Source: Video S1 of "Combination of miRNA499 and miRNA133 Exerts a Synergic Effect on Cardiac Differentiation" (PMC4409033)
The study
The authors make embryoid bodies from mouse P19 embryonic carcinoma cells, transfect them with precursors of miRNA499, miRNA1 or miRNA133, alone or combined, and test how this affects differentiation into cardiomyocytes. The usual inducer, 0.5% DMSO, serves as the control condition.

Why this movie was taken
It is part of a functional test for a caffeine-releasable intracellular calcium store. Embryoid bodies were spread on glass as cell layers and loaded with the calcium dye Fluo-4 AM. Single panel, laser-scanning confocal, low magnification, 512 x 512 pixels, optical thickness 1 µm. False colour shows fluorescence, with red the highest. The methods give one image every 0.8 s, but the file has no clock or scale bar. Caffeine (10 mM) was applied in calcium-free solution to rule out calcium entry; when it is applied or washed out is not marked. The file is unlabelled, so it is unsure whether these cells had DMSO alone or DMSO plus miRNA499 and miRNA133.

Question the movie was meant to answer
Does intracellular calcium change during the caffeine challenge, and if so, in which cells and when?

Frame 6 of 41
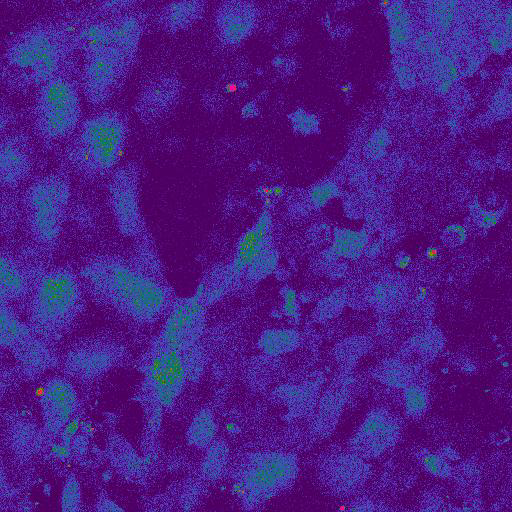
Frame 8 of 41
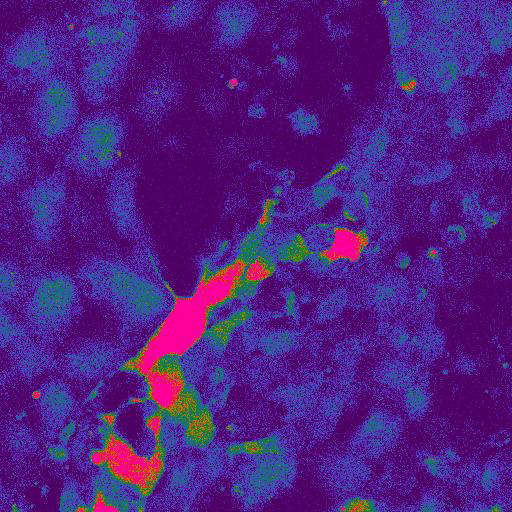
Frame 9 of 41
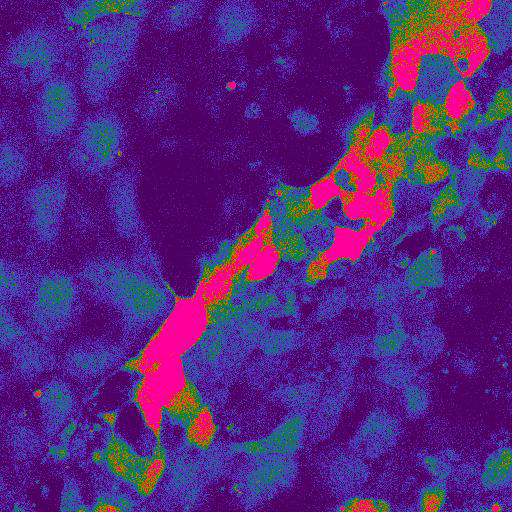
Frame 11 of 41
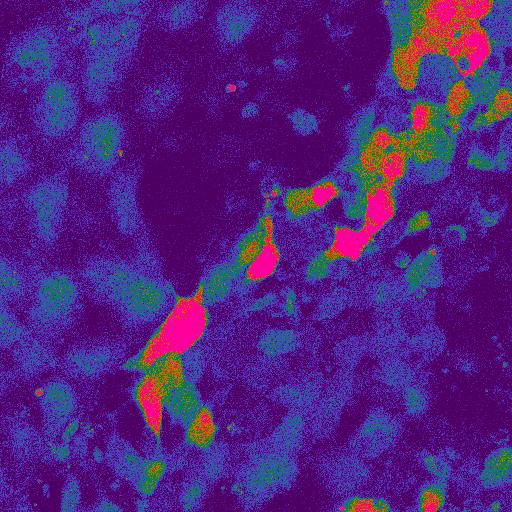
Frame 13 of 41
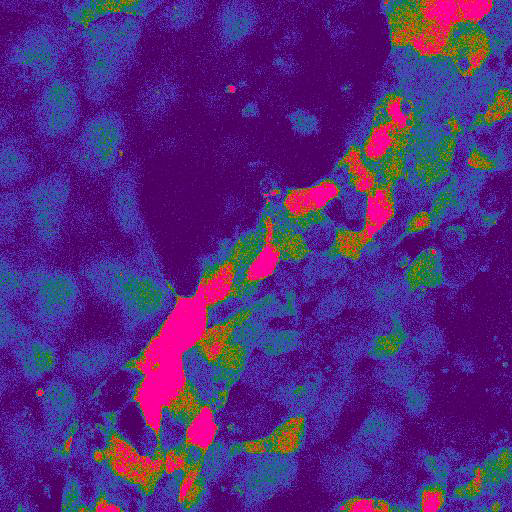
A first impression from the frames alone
The first release appears along the mechanical boundary of the shift, one frame after it. Seen: in frame 7 tissue on one side moves away from the large gap while the other side holds still. In frame 8 the first saturated cells include the gap-tip chain and the smaller-gap cell, at or near this boundary. Established: stretch or shear can raise calcium through mechanosensitive pathways or released ATP, and IP3-driven release does not need external calcium. Inference: strain at this line may have triggered or helped trigger the first release, so caffeine would not be the sole stimulus. Against it: the dense sheet joins without visible movement, and the larger shift at frame 28 starts no comparable wave, although cells may have been refractory by then.

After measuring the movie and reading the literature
A tissue jolt precedes the first calcium rise
In this one movie the cell layer is jolted about one frame before calcium first rises, but the cells that light up first are mostly not the most stretched ones, and a larger jolt of similar pattern later starts no comparable wave, so strain along the edge is not supported as the trigger.

Tests that would settle the cause are missing: caffeine timing is unmarked, and there is no vehicle switch or second movie. What follows is one event in one field.

The movement is real. In frame 7 the lower-left tissue moves about 5 pixels left and 2 down, while the right side moves 0-1. Calcium rises within about one frame. That part of the observation stands.

Two details change. The image is drawn from top to bottom. In frame 7 only rows below about 200 have moved; those above catch up in frame 8, so part of the apparent edge is scan timing. Likewise the top rows of frame 8 were read before the rise. A spot at the edge of the upper-right sheet was read half a frame before the gap tip, so the first cell cannot be named.

The early band also mostly misses the strain. In the lower half the two coincide in 5 of 17 rows; elsewhere peak strain often lies well to the left of the first cells. High-strain tiles respond early in 13 of 40 cases against 99 of 351 elsewhere (p=0.58), and strain predicts early onset no better than chance (AUC 0.58, null 0.27-0.75). The upper half goes the other way, AUC 0.78 to 0.87, but on 12 early tiles after cleaning. Strain as trigger is not supported, and not excluded.

A second jolt, in frame 28, is about twice as large and similar in pattern (r 0.90 horizontally). No comparable wave follows: 2 of 57 strained, inactive tiles start then, against 20 of 238 others (p=0.27). Empty, refractory or depleted tiles make this weak.

I tested whether this jolt marks caffeine washout. It came out against: decline begins at frames 25-26 in all 3 regions, and 479 of 632 responding tiles peak before frame 26. The similar jolts still suggest an outside disturbance, because calcium was absent before one and falling during the other. That the first is the switch to caffeine is inference.

The paper superfused caffeine in calcium-free solution and found that ryanodine or CPA nearly abolished the response. This favours caffeine acting on ryanodine receptors. The paper does not plot the jolt or onset order in what I read. Changing perfusion can deform cultured cells and release stored calcium, so a flow contribution to the first phase, which dips before a second rise, remains open.

Commitment: about 60% for a handling disturbance plus caffeine release, about 15% for flow starting an early phase, about 8% for boundary strain. A vehicle-only switch at equal flow would decide.

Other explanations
1. Flow, shear or released messenger starts an early phase before caffeine acts, not tied to the strain line: about 15%. For: dip and second recruitment; such release can run without external calcium. Against: ryanodine nearly abolishes responses, which a pure IP3 route should survive; the published red caffeine trace also has two peaks. Needed and unavailable: vehicle switch.
2. Local strain at the boundary triggers release (first reader): about 8%. For: time order; upper-half AUC 0.87 (12 early tiles); overlap at 4-5 of 17 lower rows. Against: lower half no better than chance; right cell without measurable strain; top-quintile displacement tiles only 12/79 early. At the larger frame-28 jolt, onset in frames 28-30 occurs in 2/57 high-strain inactive tiles v 20/238 others; Fisher p=0.27, so no enrichment, but also no significant deficit, and many of these tiles may be cell-free, refractory or depleted.
3. Contraction outside the view moves the tissue and a wave then enters: about 8%. For: the layers are beating ones; motion precedes local calcium. Against: the paper finds calcium-free solution stops beating promptly; a similar jolt comes while calcium is falling.
4. Stage or focus movement: about 4%. For: lower-left brightness falls 0.71 to 0.62 in frame 7, and the field is somewhat outward from the gap. Against: a whole-stage shift would move all regions alike. 
The remaining 5% is unassigned.

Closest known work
Nearest opened: PMC7886682 (passages). Same: altering perfusion deforms cultured cells on glass and raises calcium, still present in calcium-free solution (reduced 22%), reduced 62% by thapsigargin, with ATP release. Differs: urothelial cells, air-liquid interface, no caffeine. What is left as new: only the unproved timing of a jolt before a caffeine response in one P19 cell layer. 
PMC4409033 (source, passages and figures opened): same preparation and RyR-dependent response; no motion or onset analysis. 
PMC9817106 (passages): TRPC1 and stretch-modulated SR calcium leak in neonatal rat myocytes; a possible mechanism, no jolt-triggered wave in the passages read. 
PMC8152234, PMC7432954 (abstracts only): stretch raises RyR opening by X-ROS. PMC3797415 (abstract only): flow-induced connexin/ATP calcium signalling in kidney duct.

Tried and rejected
My first draft read the two jolts as bracketing the response, with decline starting at frame 28; the breakpoint test rejected that (frames 25-26), and the abrupt frame-28 drop on the left is at least partly shift or focus. Phase correlation failed; template matching replaced it. Two right-hand particles slipped to neighbouring cells and were discarded. Small matches of 2 px or more in 3-9 tiles per transition at frames 8-19 and 29-31 mix brightness change and relaxation, so the 2-jolt count rests on the coherent leftward block motion (7 leftward of 59 tiles at 6-7, 8/35 at 7-8, 20/56 at 27-28). Frame 6-to-8 displacement was dropped where calcium changed the texture. Composite strain AUC 0.69 (null up to 0.69) was dropped as contaminated. False colour is unfolded approximately and saturates, so onset and not amplitude is used.

